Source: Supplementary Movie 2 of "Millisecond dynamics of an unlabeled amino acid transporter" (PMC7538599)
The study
The authors use high-speed atomic force microscopy (HS-AFM), in which a fine tip repeatedly scans a surface in buffer, to follow the movements of single unlabeled GltPh molecules in a membrane. GltPh is an aspartate transporter from the archaeon Pyrococcus horikoshii, related to the mammalian excitatory amino acid transporters.

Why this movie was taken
It belongs to the basic description of the sample, before single transporters are imaged. GltPh purified from E. coli was reconstituted into vesicles (proteo-liposomes, up to 300 nm in size) made of DOPC/DOPE/DOPS lipids (8:1:1), which were deposited on freshly cleaved mica and imaged in buffer. There are no cells and no fluorescent label. It is a single-panel view from above; the false colour reports height, from dark (low) to white (high). The exact buffer for this movie is not stated. The printed clock runs from 0 to 51 s over 52 frames, about 1 s per frame. Scale bar 200 nm.

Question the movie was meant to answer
How do the proteo-liposomes behave on the mica over time, and how is the protein distributed in their membrane?

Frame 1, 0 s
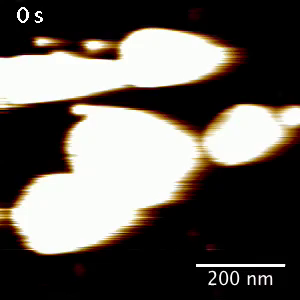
GltPh is a homotrimeric transporter that uses the sodium gradient to carry aspartate across the membrane. From other work, each subunit's transport domain slides like an elevator, by roughly 1.5–2 nm, against a scaffold that stays fixed in the bilayer. Here the purified protein sits in closed vesicles of fluid DOPC/DOPE with some anionic DOPS. Mica is also negatively charged, so adhesion probably depends on cations in the buffer and on van der Waals attraction. Adhesion flattens a vesicle while membrane tension and enclosed water resist; if the membrane ruptures, it can spread into a flat bilayer, exposing transporters to the tip. The movie asks whether that happens and how GltPh is then distributed.

At 0 s the proteo-liposomes are adsorbed but still stand high above the mica, in keeping with closed, water-filled vesicles. Their height saturates the scale, so no protein can be resolved on them. Several touch or are clustered, with bodies about 150–300 nm across, and a narrow contact joins two neighbours; whether they are fused or merely adhering is unclear. Their streaked flanks suggest soft membrane yielding to the tip, though tip shape also broadens tall edges. A few faint discs lie on the mica, so some lipid may already be flat; the height display is too dark to show or exclude more.

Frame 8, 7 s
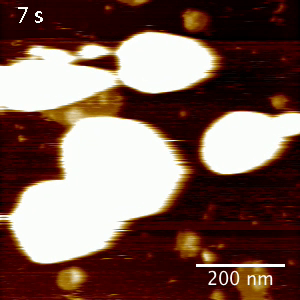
Some lipid already lies flat on the mica beside the standing proteo-liposomes. Discs about 50 nm wide, and a thin sheet between the upper and central vesicles, sit far below the vesicle tops, as ruptured or spread bilayer would. They become clear as the height display shifts between 2 and 4 s, and several were already faint at the same spots at 0 s, so the discs probably formed before the movie; whether the sheet is new cannot be told. Raised spots on these patches could be GltPh or its clusters, but no trimers are resolved.

The large vesicles remain tall, so none has visibly collapsed. A small tall knob on the central vesicle's upper-left corner is replaced between 2 and 3 s by a low raised spot, so a little membrane there has probably flattened or been knocked off. The central body and its right-hand neighbour come apart after 5 s, leaving a clear gap, and the upper pair is now joined only by a narrow neck. The first contact was therefore probably weak adhesion or overlapping tip-broadened flanks, not fusion. The flanks also recede, perhaps because membrane yields or relaxes, though better tip tracking would look similar.

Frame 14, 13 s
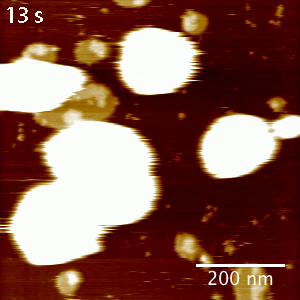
Two small proteo-liposomes beside the upper vesicles flatten onto the mica while the large ones stay up. Both are tall at 7 s; the left one is half flat at 8 s and by 9 s is a disc with a raised part about where its last tall portion stood. The other flattens over the same seconds, but a tall strand toward the upper central vesicle lasts until about 12 s, and a raised patch remains on that side at 13 s. They may have burst, or the tip may have pressed or stripped them down.

GltPh appears to be unevenly distributed in the flat lipid. The sheet between the upper-left and central vesicles shows a smooth lower membrane and a raised, irregular plateau, which sharpens from 9 s and keeps its place. The plateau is probably a dense GltPh patch above nearly protein-free bilayer, since these unsaturated lipids should not form thick ordered domains. A second lipid layer remains possible, and no trimers are resolved. The sheet's free edge barely moves, so it is being uncovered rather than spreading.

The upper vesicles lose their last contact around 11 s without either collapsing, which supports adhesion or tip-broadened flanks over fusion. Most right-hand flanks recede, largely as better tip tracking would produce. The central body, however, also extends about 35 nm leftward over the mica, so its soft membrane is probably being deformed or pushed by the tip.

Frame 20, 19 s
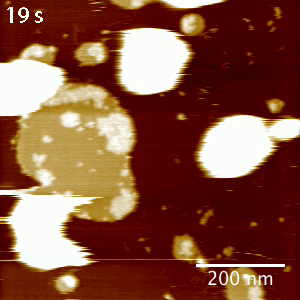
The central proteo-liposome loses its tall body in about one scan around 14 s, leaving a flat membrane on the mica by 15 s that is continuous with the sheet noted earlier. Two routes are possible: the vesicle burst and its upper membrane was swept off, or the tip dislodged a vesicle resting on bilayer already there. I lean toward removal, because the patch is little larger than the former footprint and a new tall body, perhaps the displaced material, appears at the top of the field.

The exposed membrane strengthens the case for uneven protein distribution. Grainy, raised islands up to about 100 nm across, probably packed GltPh, sit mostly near the edge of a smooth, protein-poor bilayer. Small isolated spots may be single trimers or small groups, but are unresolved. From 15 to 19 s the left edge advances tens of nanometres and smooths, as fluid lipid spreading under adhesion and edge tension would. The largest island also becomes more compact. The lower vesicle's flank retreats, uncovering more bilayer.

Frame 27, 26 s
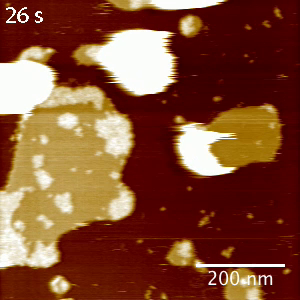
More proteo-liposomes are giving way to flat bilayer on the mica, one neighbour after another. The lower-left vesicle shrinks back over 20–21 s, then by 22 s most of its tall body is gone, leaving membrane continuous with the central sheet. On the right, the small companion of the large vesicle flattens first, over 22–23 s, into a low smooth disc. At 24 s the large vesicle opens on the side facing that disc, and its remaining body is pushed or peeled to the left as smooth membrane is uncovered. The opened membrane may have joined the companion's, giving the rupture a starting point, but the tip could equally have displaced both. The right-hand bilayer reaches another small disc by 25–26 s and probably merges with it.

The lower-left membrane carries broad raised islands, probably packed GltPh, mainly at its edge, whereas the part of the right-hand vesicle opened so far has only a few spots. Its smooth bilayer stands only about four-fifths as high above nearby mica as the central one, taking the height scale as linear. A stacked bilayer in the central sheet should nearly double the height, so that is unlikely. Rapidly diffusing transporters that raise the average, or a thicker water layer beneath, would fit better.

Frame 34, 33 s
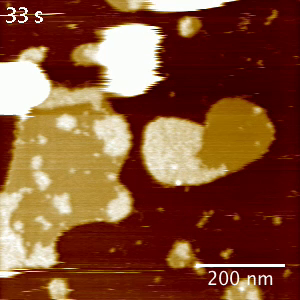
The last tall part of the right-hand proteo-liposome collapses between 29 and 30 s into a flat, grainy membrane that is probably dense with GltPh. It reaches about 50 nm farther over the mica than the standing body did, and the vesicle's whole membrane grows in one scan from about 30,000 to 40,000 nm². That is nearly twice the outline the vesicle and its companion had while standing, as expected if the upper and lower membranes now lie open side by side. This favours rupture with incomplete unrolling over loss of the upper membrane. Adhesion probably drives the spreading, with the tip perhaps triggering it.

Most of this vesicle's protein was apparently in the part that stood longest. The grainy region meets the smooth bilayer at a sharp border that holds to 33 s, so packed transporters seem not to mix readily with the lipid. It stands about 1.8 times as high above the mica as the smooth bilayer, and nearly as high as the islands of the central sheet, although the smooth membranes around them differ. One material spanning the membrane fits this better than a second bilayer lying on top, which is not excluded; trimers are unresolved. The smooth part has meanwhile rounded, as edge tension in fluid lipid would produce. The two upper-left vesicles stay tall.

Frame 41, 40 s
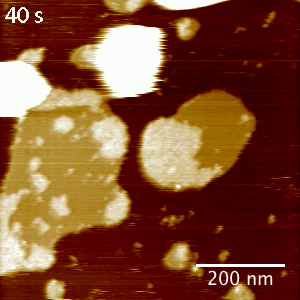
The ruptured right-hand proteo-liposome now behaves as two materials: mobile lipid flows around an almost solid, probably GltPh-packed region. By 34 s the smooth bilayer has filled most of the notch beside the packed region. Through about 38 s its far edge pulls back some 40 nm beyond drift while its upper edge bulges outward. The lipid is thus redistributing rather than spreading further, as edge tension shortening the exposed rim would produce. Adhesion evidently no longer dominates here, although the tip may be helping to drag the edge.

The packed region keeps its size and most of its outline, consistent with crowded transporters holding one another in place; only its thin tail shortens and its border roughens. A spot on the receding rim travels with it, and another, if it is the same one, moves roughly 90 nm inward. These are probably small GltPh groups in fluid lipid. The central sheet keeps its islands, and the upper-left vesicles stay tall.

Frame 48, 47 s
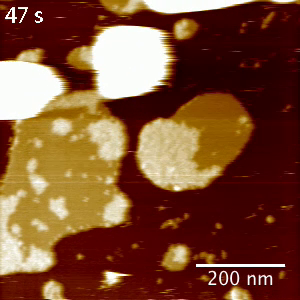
The ruptured right-hand proteo-liposome has nearly settled: apart from slight drift, its smooth bilayer neither spreads nor retreats, so adhesion, edge tension and anchoring by the packed region are probably close to balance. That region keeps its sharp border, and much of its grain pattern recurs from scan to scan, so the molecules there are probably held in place. Grains about 10 nm across would suit GltPh trimers, roughly 8 nm wide, but are close to the image blur and cannot be identified.

In the central sheet, large islands hold their shapes, and several isolated small spots also keep their places, staying within about 10 nm of where they stood at 19 s. Free protein in fluid lipid would wander much farther, so these are probably pinned to the mica or to hidden neighbours. Only some of the tiniest spots, beside the round island and along the rim, come and go between frames, as mobile GltPh groups might.

The tall vesicles remain intact. Their tops broaden between about 44 and 47 s, which suggests poorer tip tracking or gentler force rather than swelling. Near the lower edge, a tall particle appears first as a streak at 44 s, then stays put from 45 s; it is probably a small vesicle or aggregate adsorbing from solution or being dropped by the tip.

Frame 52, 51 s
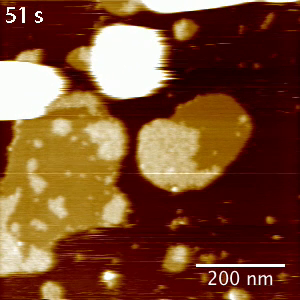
The upper central proteo-liposome, still standing, changes outline without rupturing. Its lower-left flank, which overlapped the edge of the raised part of the neighbouring sheet at 47–48 s, draws back by about 20–40 nm near the base between 48 and 49 s, and the body stays rounder through 51 s. The same corner was already rounded at 44–45 s and then bulged out, so this is a reversible shift of soft membrane or of tip tracking rather than one lasting release; a weak adhesion letting go is possible but not shown. The sheet's edge is intact where they met, arguing against fusion. The wavering right flank shows no net swelling or loss.

The flat membranes have settled. In the ruptured right-hand vesicle, the packed region and smooth bilayer keep their shared border, while in the central sheet the large islands and several isolated small spots hold their places and only a few of the tiniest spots still rearrange. So most of the visible raised material, probably GltPh, ends up nearly immobile in protein-poor fluid lipid; any freely diffusing transporters would be too fast for these scans to show. Trimers remain unresolved. Vesicles with different fates over 51 s suggest that rupture depends on each one's adhesion, tension and disturbance by the tip.

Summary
GltPh is a trimeric transporter embedded here in closed proteo-liposomes. Adhesion to mica flattens a vesicle against its membrane tension and enclosed water, and rupture lets it open into a flat bilayer. At 0 s the large vesicles stand tall and hide their protein. By 13 s discs and a sheet are resolved beside them, partly because the height display had changed, and two small vesicles have flattened. The central vesicle loses its tall body around 14 s and the lower-left one by 22–23 s, leaving a continuous sheet. On the right a small companion flattens at 22–23 s, the large vesicle opens from 24 s, and its remaining body unfolds between 29 and 30 s, giving nearly twice the standing outline. Its smooth lipid then rounds and shifts until about 38 s at nearly constant area, probably under edge tension, while a grainy region, probably packed GltPh, keeps its place. By 51 s the flat membranes have nearly settled. Two upper vesicles stay tall, so fates differ, probably with adhesion, tension and tip disturbance.

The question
The movie answers it partly. The behaviour is clear: individual proteo-liposomes lose their tall bodies at different times and leave flat membrane, while others persist (0, 13, 26, 40 and 51 s). The 26 and 40 s frames show one vesicle caught half open and then flat. The area gain suggests that vesicle kept most of its membrane; the central one left no more than its outline and may have lost some. Whether collapse was spontaneous or tip-driven is not settled. The distribution is clearly uneven: dense raised patches, small spots and smooth membrane coexist (26, 40 and 51 s). Height and grain make GltPh the likely raised material, and Supplementary Movie 3, at higher magnification, shows membrane crowded with distinct spots a few nanometres apart. Here trimers are unresolved, and neither protein identity nor orientation is shown.

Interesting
1. Packed regions keep sharp borders with fluid lipid, their grain recurs over seconds, and several isolated spots stay within about 10 nm for half a minute. GltPh contacts may hold the patches together, but still, isolated spots point to pinning by the mica. The segregation is fairly certain; its cause is not. Protein-free liposomes, varied protein-to-lipid ratios and a softer or more distant support would test this.

2. The right-hand smooth bilayer stands about four-fifths as high as the central one above neighbouring mica, if the display is linear in height. A stacked bilayer should nearly double the height and so is unlikely. Fast-diffusing GltPh could raise the central average, but a thicker water layer could too, so confidence in the cause is low. Calibrated height histograms and single-line scanning, which catches passing molecules within milliseconds, would separate these.

3. The part that stood longest became the raised region in the right-hand vesicle, and apparently in the two small vesicles that flatten by 13 s. Crowded protein may stiffen membrane and delay its unrolling. There are few cases, and a folded remnant could look similar, so confidence is low. Comparing opening at different protein densities and scanning forces, including pauses without scanning, would test it.

